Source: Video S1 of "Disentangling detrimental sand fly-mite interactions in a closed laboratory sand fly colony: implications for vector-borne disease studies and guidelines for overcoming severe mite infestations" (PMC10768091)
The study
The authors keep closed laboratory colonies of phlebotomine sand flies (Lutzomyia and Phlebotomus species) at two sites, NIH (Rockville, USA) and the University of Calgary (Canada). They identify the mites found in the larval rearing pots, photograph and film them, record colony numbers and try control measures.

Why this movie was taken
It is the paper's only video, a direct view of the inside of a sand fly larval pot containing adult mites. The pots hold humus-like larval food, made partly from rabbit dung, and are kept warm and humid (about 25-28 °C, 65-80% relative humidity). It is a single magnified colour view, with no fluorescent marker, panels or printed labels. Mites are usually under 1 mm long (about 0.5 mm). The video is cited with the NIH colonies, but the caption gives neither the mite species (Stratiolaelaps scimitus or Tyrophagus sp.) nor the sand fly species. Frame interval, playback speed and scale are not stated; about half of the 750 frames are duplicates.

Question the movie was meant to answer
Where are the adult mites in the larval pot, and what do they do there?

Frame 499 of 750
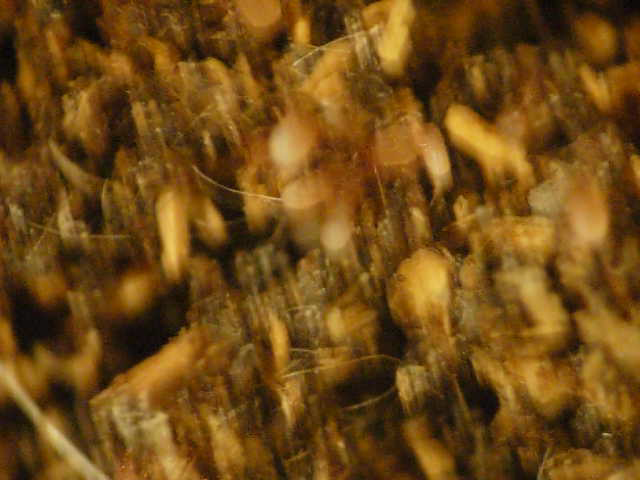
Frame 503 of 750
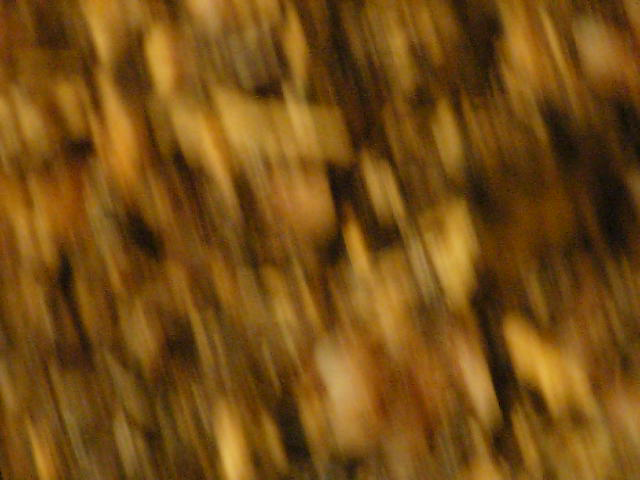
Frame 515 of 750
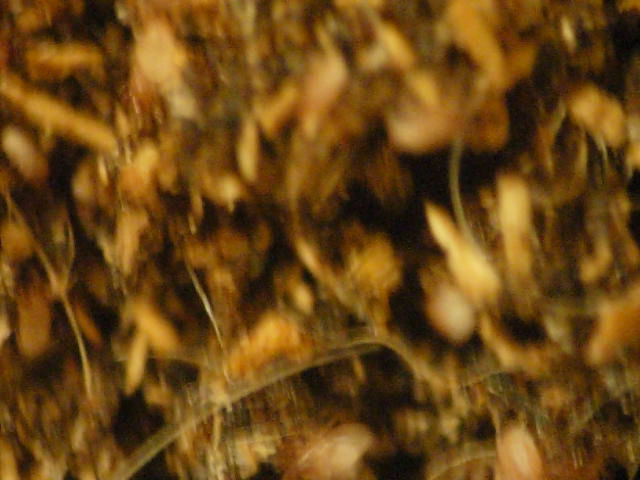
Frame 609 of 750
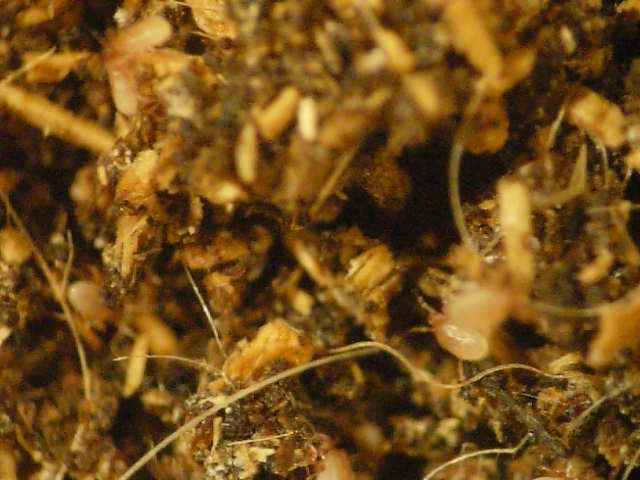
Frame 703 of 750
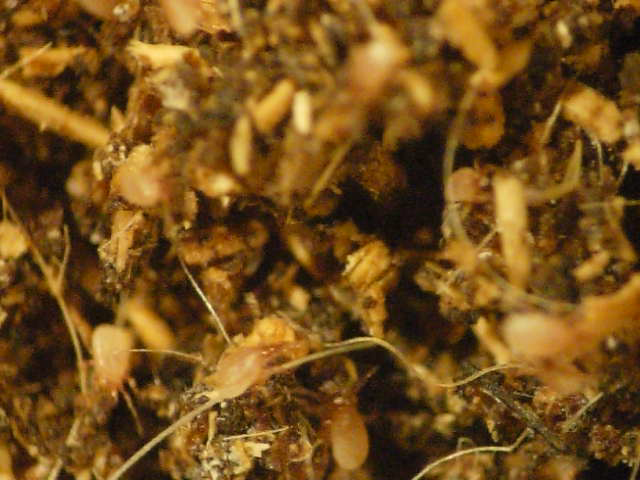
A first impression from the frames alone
A mite appears to carry or tow a whitish, faintly banded object nearly as long as itself. Seen: a flake drops and exposes the object. It lies against one mite (556), is partly covered while two mites overlap there (578-609), shows again between them (663), and then shifts in the same direction as the departing mite (about 684). A whitish streak may still be present in the overlapping pair at 706. Established: Stratiolaelaps takes soft-bodied soil prey, while Tyrophagus mainly grazes fungi and debris. Inference: this is the nearest the movie comes to food handling. If the object is prey or insect remains that are gripped, it would bear on diet, on the threat to larvae and on which mite this is. A shed skin or chaff snagged on the legs is equally possible, because no mouthparts, head capsule or bristles are resolved.

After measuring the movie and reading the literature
A mite shifts a pale scrap once
In a sand fly rearing pot, a whitish beaded scrap that had stayed in one place was pulled away once as a mite walked off, lying at the mite's rear end rather than visibly in its mouth, so chance snagging is likelier than carrying food, and neither the scrap nor the hold can be identified.

Mites in sand fly larval pots could hunt larvae, scavenge remains or graze mould, so a mite seen holding something would matter. The first reader thought one carried or towed a whitish banded object from frame 539 to 706. What cannot be shown comes first: the scrap is unidentified, no grip is resolved, and carriage after about 669 fails its test. Separate white pieces appear near this mite in 9 of 23 kept frames, but also near mites in 16 of 124 comparison frames, and two comparison windows score as high as the event.

What is seen is one object, one mite and one clear displacement, in the only movie. A flake collapses at 529-539 and exposes a beaded pale strip about half to nine tenths of a mite long. It then stays in place until 663 while mites walk over it. Once, at 553-557, its left end touches the front of a mite and dips about 15 px, returning by 561. It shows no movement of its own when well exposed at 567-573.

Between 663 and 667 the strip shifts by +17,+29 px while the mite moves +27,+33 px, against a background shift of at most a few pixels. Its old place then has no white for the rest of the movie, while a static glint used as a control is unchanged. The mite appears to walk towards lower right, and the strip lies at its rear, turns crosswise and bunches. That meets the reader's own refuting condition of lagging or sliding freely, and is not a visible mouthpart carry.

The likeliest cause, inferred, is a light scrap caught or swept by a leg or the rear body. Debris moved beside a mite at the same site at 529-539. Scavenging stays possible because of the single front-end contact, and because a hold under the body would be hidden. Two other pale items beside mites were debris uncovered as the mite moved off.

The paper's full text and all its figures do not describe such an event. The nearest paper opened, PMC6286145, reports S. scimitus jabbing Varroa and leaving an apparently empty cuticle; PMC5687099 advises removing sand fly remains from pots. Neither describes towing. What remains new is one short, ambiguous shift of an unidentified scrap, which says nothing reliable about diet, mite species or threat to larvae.

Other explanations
1) Food handling or scavenging of prey, larval skin or insect remains, about 0.22. For: 1 brief front-end contact with a 15 px dip. Against: strip released by 561; at the real displacement it lies at the end away from the mouth and swings; no mouthpart grip is resolved.
2) Live prey or young sand fly larva being subdued, about 0.03. Against: no self-movement while well exposed at 567-573; no dark head or tail bristles as in Fig. 1e. This resolution may miss them in a very young larva.
3) The mite's own product (excreted strand or skin), about 0.04. For: at the rear end. Against: a separate strip is already in place when the flake falls.
4) Optical effect, about 0.06. The shift itself is not drift, focus or a splice, but the white tufts after 669 may be highlights or background, as similar pieces occur near other mites (16 of 124 frames).

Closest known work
Nearest, opened: PMC6286145 (passages): S. scimitus jabs Varroa mites with chelicerae, and the apparently empty cuticle is left behind. Same: a species reported from these colonies and contact with an arthropod-sized item. Differs: prey known, no towing.
PMC5687099 (opened, mite section): some mites in sand fly pots eat insects; carcasses, legs and wings should be removed. Same setting; no handling behaviour described.
PMC5602048 (opened, passages): soil parasitid feeding on a springtail at its mouthparts. Differs: held in front, other family.
PMC13529868 (opened, passages): a soil mite attacking Drosophila larvae that twist to dislodge it. Differs: live prey; no towing in the passages read.
PMC8085810: search listing only, not opened.
Left as new: only one filmed shift of an unidentified scrap by a mite in a sand fly pot. Searches found no matching account, which is a limited search.

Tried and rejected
The first colour rule (blue/red) mixed strip and mites; a green/red whiteness rule was used instead. Mite centroids during overlap (589-655) merge two mites and were not used. The occupancy map as proof of attraction was rejected as confounded. The separate-white-piece test did not discriminate well (9/23 against 16/124, with comparison windows up to 5/11), so continued carriage to 706 was dropped as a claim. Two possible repeats were pale debris uncovered as a mite moved off: lower-left block at 681-749 and yellow flake at 361-421.

